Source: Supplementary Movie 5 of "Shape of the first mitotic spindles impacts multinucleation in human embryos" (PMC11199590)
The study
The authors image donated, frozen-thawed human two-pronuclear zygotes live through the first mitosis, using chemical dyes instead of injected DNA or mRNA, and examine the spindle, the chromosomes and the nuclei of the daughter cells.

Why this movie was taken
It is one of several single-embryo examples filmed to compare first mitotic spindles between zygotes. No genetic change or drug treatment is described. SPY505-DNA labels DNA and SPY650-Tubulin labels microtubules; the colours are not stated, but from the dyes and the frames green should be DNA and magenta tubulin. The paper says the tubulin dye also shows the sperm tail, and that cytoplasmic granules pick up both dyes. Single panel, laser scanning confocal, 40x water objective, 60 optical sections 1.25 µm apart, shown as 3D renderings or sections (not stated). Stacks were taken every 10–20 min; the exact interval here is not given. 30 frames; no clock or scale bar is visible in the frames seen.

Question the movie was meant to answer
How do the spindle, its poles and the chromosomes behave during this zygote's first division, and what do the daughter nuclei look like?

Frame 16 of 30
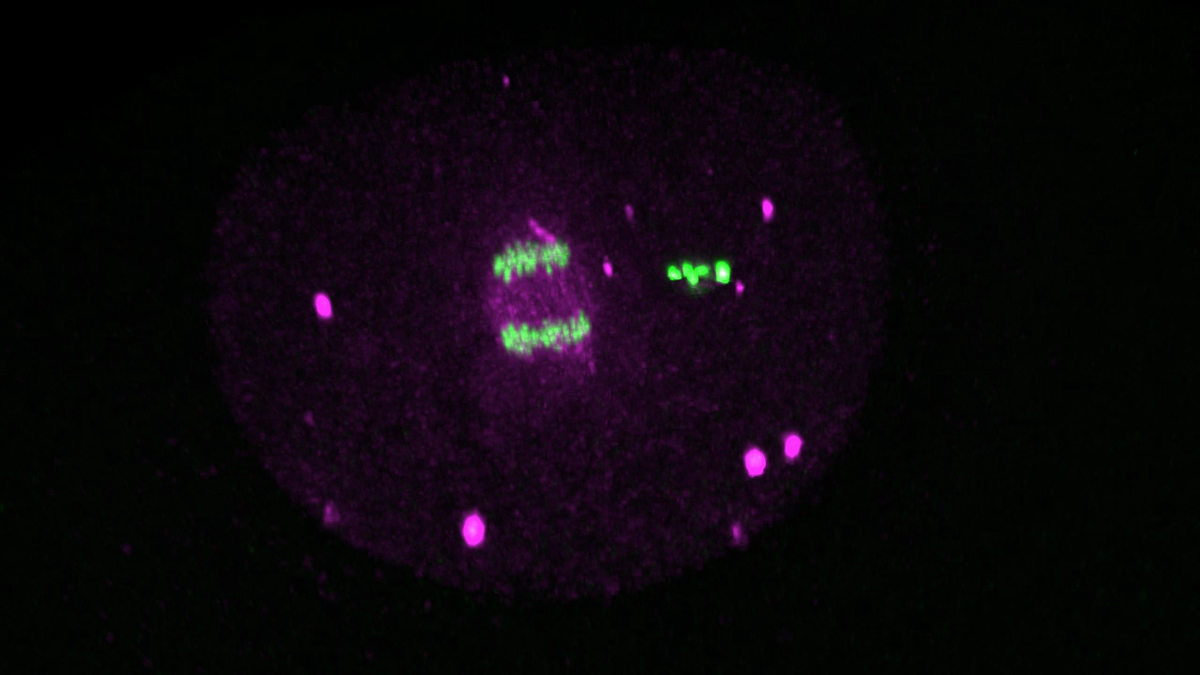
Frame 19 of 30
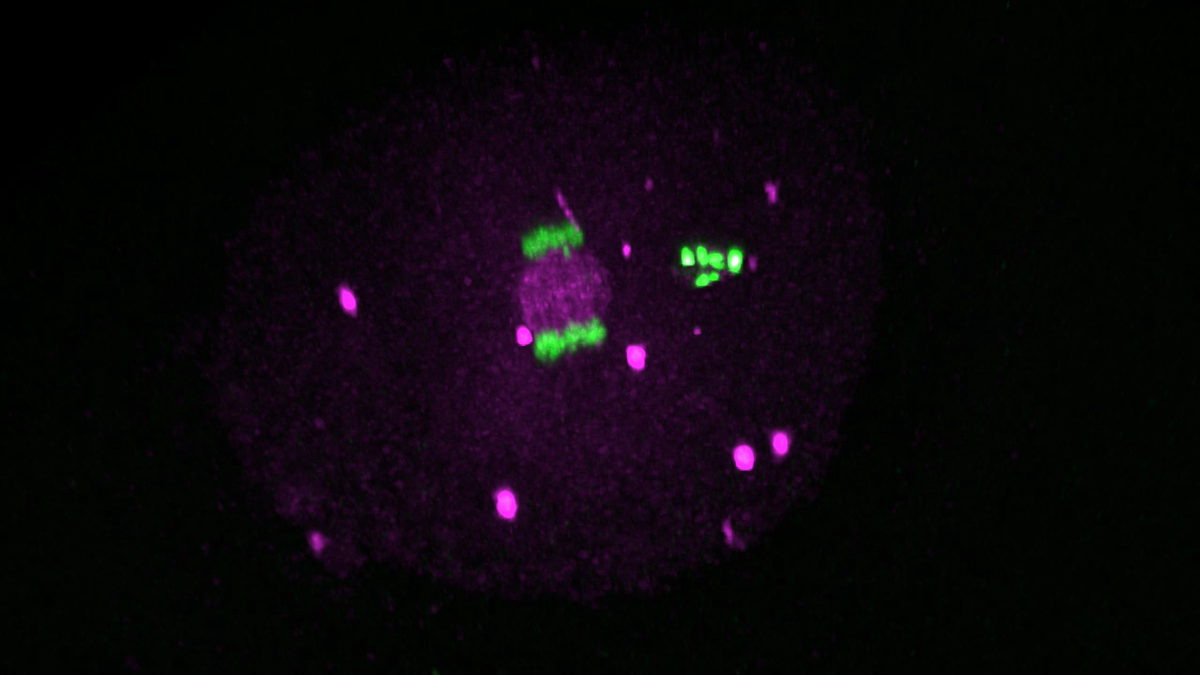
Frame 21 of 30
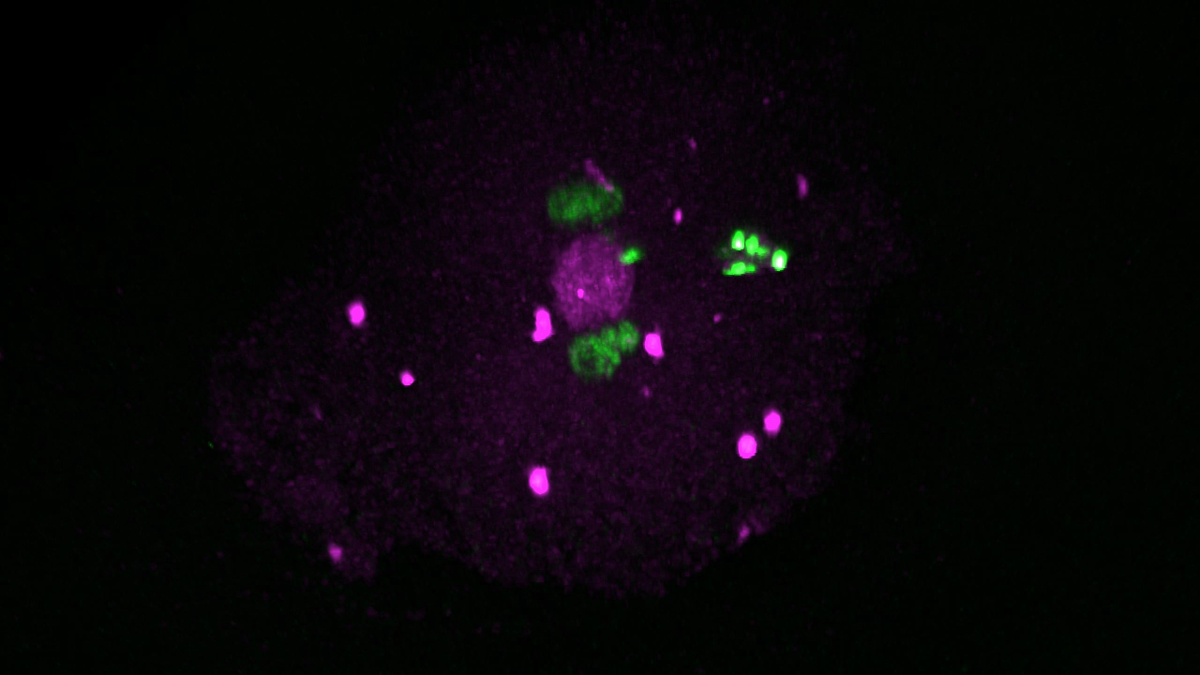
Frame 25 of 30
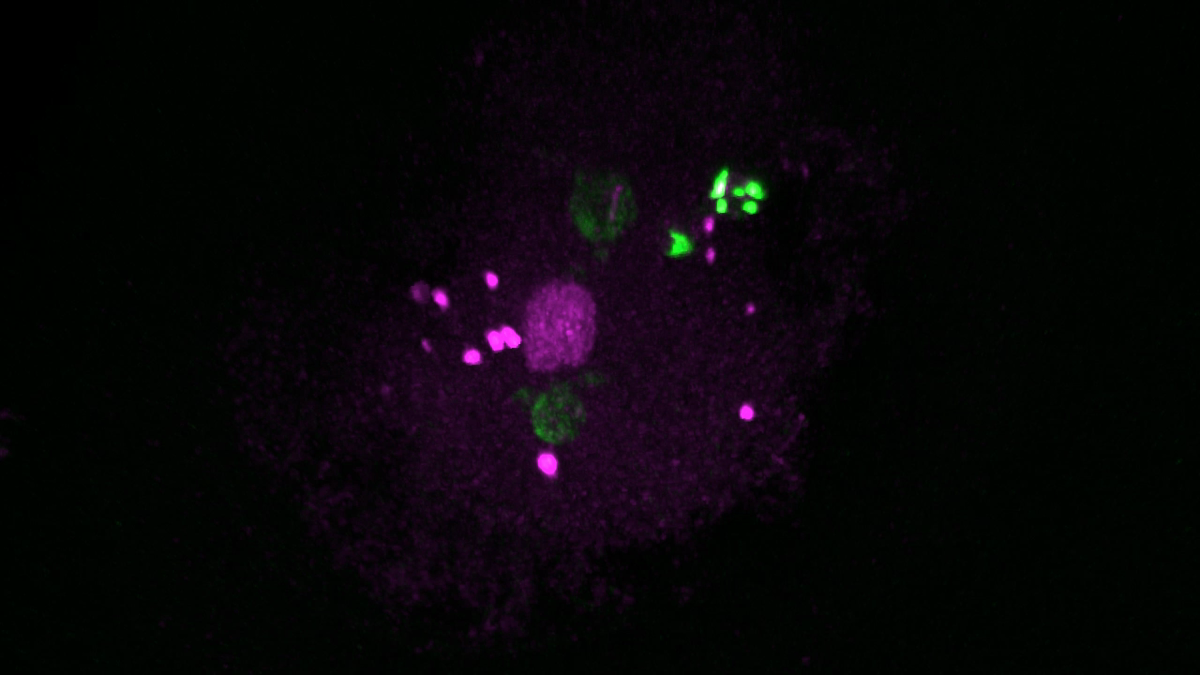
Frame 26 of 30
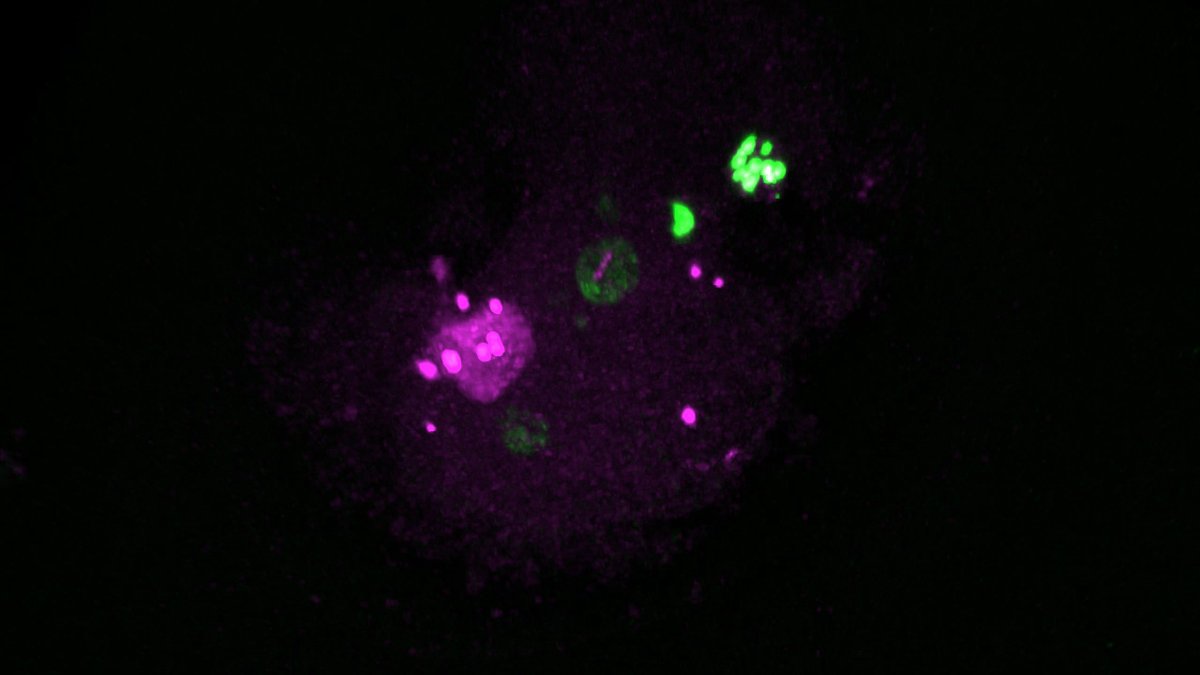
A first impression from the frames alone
The broad pole yields the wider, lobed chromosome set, while the tapered pole yields a compact round nucleus. The half-spindle with a flat edge and tubulin-dense corner just before anaphase gives a set that looks wider than its sister in frames 16-19. That set then becomes a main ring plus a side lobe (frames 21-24), with smaller DNA bodies beside it (25 and 30). The side lobe lies on the same flank as the tubulin-dense corner, and a faint tubulin streak extends past that flank at anaphase. The rod-side set becomes one round nucleus. Inference: chromosomes led to separated foci at an unfocused pole are not gathered into one disc, so the envelope forms around lobes. This would link pole shape directly to nuclear shape, within one cell with its own internal comparison.

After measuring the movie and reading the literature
Splayed spindle pole, split nucleus: one zygote
In one human zygote, the chromosomes pulled to the splayed end of the first spindle stayed about 20% more spread out and formed a split nucleus, while those at the sperm-tail end formed one main nucleus with small extra DNA bodies; whether the splaying caused the split is untested.

A human zygote's first spindle must gather each chromosome set tightly enough for one nuclear envelope to close around it. The source paper reports that spindles whose poles splay late in metaphase yield multinucleate two-cell embryos. The first reader proposed something narrower: within one cell, the splayed pole makes the lobed nucleus and the tapered pole the round one.

The limits come first. This is one zygote; 0 of 5 other movies opened is labelled unilateral, kinetochores are unlabelled, and no pole was manipulated, so cause is untested. Set width also failed as a predictor: in Movie 4 the narrower set shows the clearer gap, and Movies 4 and 6 have similarly unequal sets (1.16, 1.12) although both of their sets split. The rod-side daughter is not clean, carrying small DNA bodies and a bleb in frames 26-27. In this view the poles differ only modestly, partly by frame 6.

The central contrast is nevertheless there. Through anaphase the set away from the sperm tail is 1.17-1.22 times as wide as its sister; three focused spindles give 0.87-1.07. The far set then becomes a ring with a second body, and its solidity falls to 0.70 while the rod-side nucleus holds 0.94. The second body lies on the flank where tubulin formed a dense corner. The authors' Fig. 3a(v) shows two separate bodies at this pole, so depth overlap is unlikely. I match figure to movie by citation and sequence.

A local rule, each pole shaping its own nucleus, fits the controls loosely: 3 of 3 focused spindles gave single main nuclei, and 2 of 2 broad or bilaterally defocused spindles split at both poles. But 9 of 15 bipolar focused spindles were multinuclear, so general instability with chance differences between sisters is a serious rival. Telophase lobing can also be transient.

The paper partly contains this. It names this movie's defocused pole and multinuclear outcome and prints the asymmetric nuclei, but Figs 2-4, Supplementary Figs 2-4 and Table 3 score embryos or spindles, not daughters, and Fig. 6 draws both daughters multinucleate. In HeLa cells, asymmetric poles bend only the set at the altered pole, so the coupling is known in kind. What is new is one pole-matched sister difference in one human zygote.

I judge the observation partly confirmed and the interpretation partly supported, at slightly under even odds. The useful next step is to rescore the paper's six unilateral embryos by daughter.

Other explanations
1. Whole-spindle instability (low aspect ratio) with chance sister differences. For: Fig. 6 draws both daughters multinucleate after a unilateral defect; low-aspect-ratio focused spindles also give multinuclei; the rod-side daughter here has small bodies; Movies 4 and 6 also have unequal sets. Against: same-flank match and the separate bodies at the splayed pole. About 0.30.
2. Parental genomes kept apart (dual spindle), failing to merge on one side. For: known in bovine zygotes, where misalignment can yield binucleate cells. Against: one flat plate in metaphase; both poles should be affected. No pronuclear label, so untested. About 0.12.
3. Viewing angle, depth or staging. For: far/rod intensity drifts 1.12 to 1.44 over frames 16-19. Against: width ratio is threshold-independent; Fig. 3a(v) shows two bodies in another view. About 0.08.
4. Normal transient telophase lobing. For: focused Movie 1 has a notched upper nucleus in frames 22-24 that rounds up by frame 26. Against: separate bodies remain at frame 30 and in Fig. 3a(v). About 0.05.

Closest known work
Nearest for this embryo: PMC11199590 (source, opened). Same embryo and the same defocusing-multinucleation link at whole-embryo level; it does not pair each pole with its own daughter.
Nearest in kind: PMC12669695 (passages opened), HeLa, Aurora A/NuMA. Induced asymmetry between poles bends only the chromosome set at the altered pole. Same: within-cell pole-to-nucleus link. Differs: somatic cells, NuMA-rich pole and bent nuclei, not a splayed pole and split nuclei.
PMC8563290 (passages opened), bovine zygotes: dual spindles can yield binucleate blastomeres; halves compared, not with daughter nuclei in the passages read.
PMC9643329 (passages opened), human first division: lagging chromosomes, micronuclei and multipolar segregation; nuclei counted per blastomere (24% of 145 variant), but from clinical movies without spindle labelling.
Left as new: only the pole-matched difference between sisters, in one human zygote.

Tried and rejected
Fixed-threshold set area and intensity: not used, intensity drifts between sets. Frame 20 for width: nuclei already swelling, ratio 1.00 or 1.33 by threshold. Frames 10-13 pole widths: overlapped by polar body or granules; frame 11 gave no plate. Frames 27-28 segmentation: unreliable from tubulin bleed and clipping. Bright DNA body near the midzone in frames 20-21 as a lagging chromosome: left open; a bright compact body near there from frame 25 may be polar-body material, and linking the two is inference. Set width as predictor of splitting: came out against in Movie 4 and not supported in Movie 6. Supplementary Figs 2-4 for per-daughter outcomes: they show spindles only.

